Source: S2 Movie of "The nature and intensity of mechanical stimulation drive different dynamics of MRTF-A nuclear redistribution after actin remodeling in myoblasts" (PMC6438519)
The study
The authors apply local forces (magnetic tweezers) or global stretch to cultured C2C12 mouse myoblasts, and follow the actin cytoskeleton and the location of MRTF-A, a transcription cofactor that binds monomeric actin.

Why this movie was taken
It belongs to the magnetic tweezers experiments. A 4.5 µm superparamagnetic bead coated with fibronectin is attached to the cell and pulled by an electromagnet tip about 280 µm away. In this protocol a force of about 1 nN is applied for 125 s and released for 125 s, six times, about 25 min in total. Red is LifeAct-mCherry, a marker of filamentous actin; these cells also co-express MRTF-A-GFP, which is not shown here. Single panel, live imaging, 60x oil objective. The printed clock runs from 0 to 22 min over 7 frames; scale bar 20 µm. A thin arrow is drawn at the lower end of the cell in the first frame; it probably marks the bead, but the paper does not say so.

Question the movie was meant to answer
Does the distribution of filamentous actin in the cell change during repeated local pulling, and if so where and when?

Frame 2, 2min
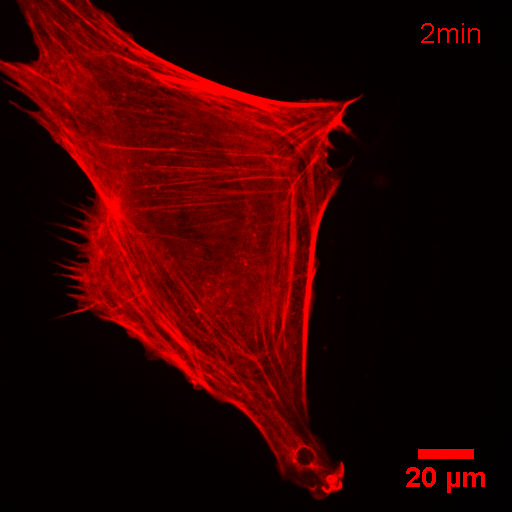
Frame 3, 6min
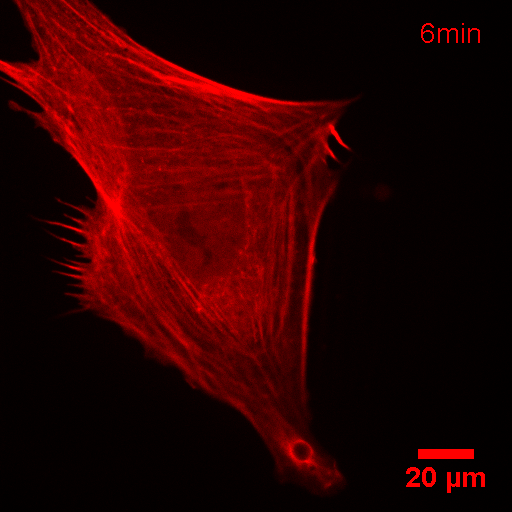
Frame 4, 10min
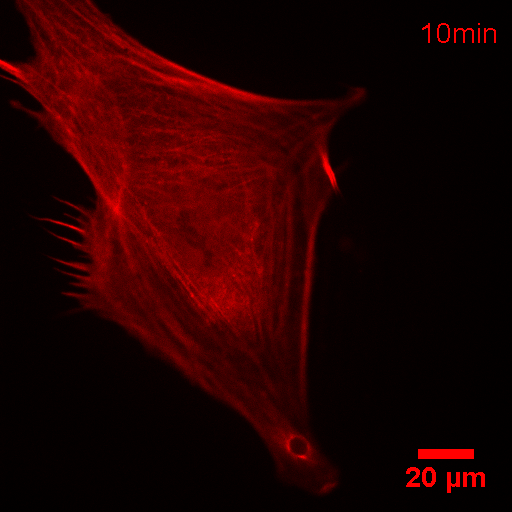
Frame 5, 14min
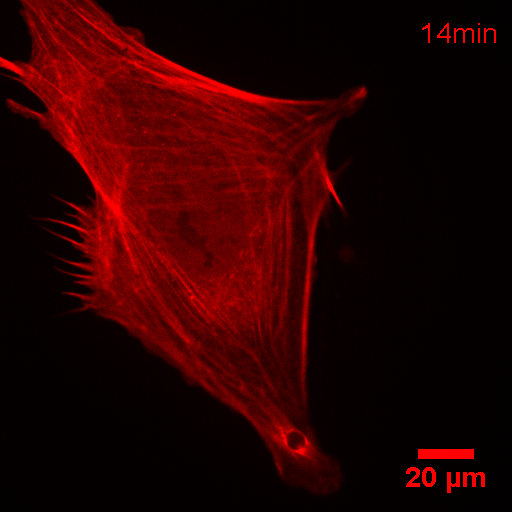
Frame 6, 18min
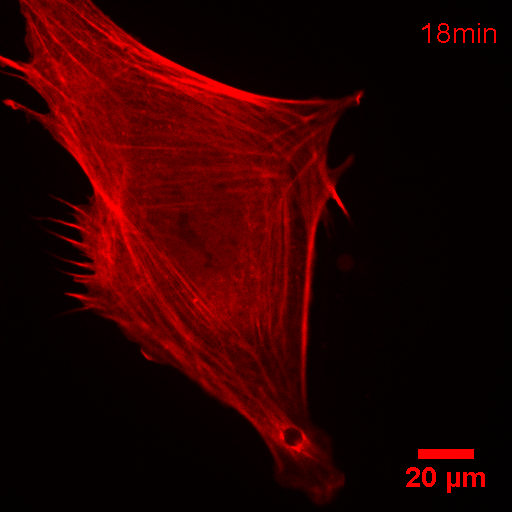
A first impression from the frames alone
The bead travels about 9 µm toward the cell body in small, similar steps while the rest of the cell stays put. Seen: the ringed dark core moves inward in every interval from 2 to 22 min, by about 2 µm per 4 min and least in the last interval. The flank node, spikes and nuclear patches shift far less, so stage drift does not explain it. Established: beads bound to integrins can ride rearward actin flow, and cells reinforce links to loaded beads. Inference: frames 4 min apart nearly match the roughly 250 s force cycle, so each frame probably catches a similar force phase and shows net progress per cycle. That fits steady flow, contraction of the extension's fibres, a ratchet that yields during pull or release, or creep toward the magnet. The late slowing could mean stronger anchoring.

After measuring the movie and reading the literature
Pulled bead creeps steadily toward the cell body
A fibronectin-coated bead on a muscle precursor cell creeps about 10 µm toward the cell body in 20 minutes, probably carried by the cell's own machinery as is already known for such beads, although no unpulled bead was filmed to prove that the magnet is not involved.

No unpulled bead, magnet direction, inhibitor or release-phase frame is available. The motion is therefore seen; its cause is inferred.

The bead in S2 (1 bead, 1 cell) advances in 6 of 6 intervals: 10 µm between 2 and 22 min, 11.3 µm from 0 min, with tracking error of at most about 0.15 µm per axis. It heads up the narrow extension roughly toward the nucleus. Speed falls unevenly from about 0.6 to 0.3 µm/min, so the steps are less alike than first described. Landmarks elsewhere shift at most about 1.5 µm, and the tip edge stays in place. This is neither drift nor retraction. 'The rest of the cell stays put' is approximate, because lower cell-body fibres shift about 2 µm the same way.

Is the magnet or the cell moving it? S1 offers the best available test. On one cell, 6 of 6 linked beads, in three groups, move toward the cell centre between 6 and 22 min, from different sides; 11 of 11 well-separated pairs get closer (permutation P 0.0045). A fixed mark moves 0.05 µm. Uniform pull from a distant tip would not bring beads together. From 10 min the result weakens to 6 of 7 inward and 12 of 17 pairs (P 0.03). The beads also share a drift, and grouped beads are not independent. Inward travel is not general either: a process-tip pair in S1 hardly moves over 6-10 min, and an edge pair in S5A seems to stay put. I therefore put cell-driven transport at about 75%. Actin flow and fibre contraction cannot be told apart; my two flow estimates disagree.

Two inferences of the first reader are not needed. With one frame per force cycle, in or at the end of each pull, a ratchet and a steady glide look identical. Late slowing does not require stronger anchoring, because unpulled beads also slow away from the tip.

The source paper shows this bead displaced in Fig 2C and S5C and gathered beads in Fig 2A, but I found no comment or plot of displacement. The nearest opened paper, PMC3556026, already reports unloaded 4.5 µm fibronectin beads moving toward the nucleus at 0.17-0.44 µm/min, fastest near the edge. What is left as new is the setting: a few beads on two myoblasts during pulsed pulling. A caution follows: the bead moves into a more actin-rich region, so some ring enrichment could come from relocation. That remains untested.

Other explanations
Magnet-driven creep: about 15%. For: a 45° pull has an in-plane part, every frame from 2 to 22 min falls in or at the end of a pull on Fig 2D's clock, and S1 beads share a common drift. Against: convergence in S1; and in S2 an out-of-focus bead-like disc moves 6.9 µm downward over 10-22 min while the tracked bead moves up, though its identity as a bead is inferred. A partial magnetic contribution is not excluded.
Magnetic attraction between beads in S1: could add to clumping at contact. Dipole force falls as distance to the fourth power, so it should be small at 12 µm or more (established physics; not measured). It cannot explain S2, where no neighbouring bead is seen ahead.
Per-cycle ratchet: about 5%, untestable with one frame per cycle.
Retraction of the whole extension: under 5%; tip edge stationary.
Stage drift or focus artefact: under 2%.
Stronger anchoring as cause of late slowing: possible, not needed; unpulled beads also slow away from the tip.
Engulfment with transport: possible; a single plane cannot separate a phagocytic cup from an adhesion ring.

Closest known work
Nearest: PMC3556026 (opened, passages). Same: 4.5 µm fibronectin beads move rearward toward the nucleus over 20 min, 0.44 µm/min (primary chick fibroblasts) and 0.17 µm/min (mouse embryonic fibroblasts), fastest at protrusions, slower further from the tip. Differs: fibroblasts and melanoma cells, traps off, no pulsed 1 nN load. Left as new: only the setting, one C2C12 myoblast bead (plus six beads on one S1 cell) during pulsed pulling.
PMC5299216 (opened, passages). Same: bead carried rearward at actin-flow speed. Differs: 1 µm poly-lysine beads on lamellipodia, about 46 nm/s; actin turnover is the main driver.
PMC1301673 (centripetal movement of engulfed particles): could not be opened; title only.
PMC8144563 (found, not opened): 1 nN on 4.5 µm fibronectin beads in breast cancer cells.

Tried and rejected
Actin flow beside the bead: two methods disagree, not used. Small-template tracking of edges and tip drifted to false matches, replaced by region registration. S2 out-of-focus disc from 6 to 10 min: 22 µm jump, probably another object; only 10-22 min used. Force-phase analysis: no release-phase frames. Ring enrichment from 0 min: drawn arrow and focus changes contaminate it; the rise is also not monotonic (1.36, 1.07, 1.31, 1.18, 1.34, 1.30, 1.55). S1 beads before 6 min: identities uncertain as new beads arrive, so excluded from the convergence test.

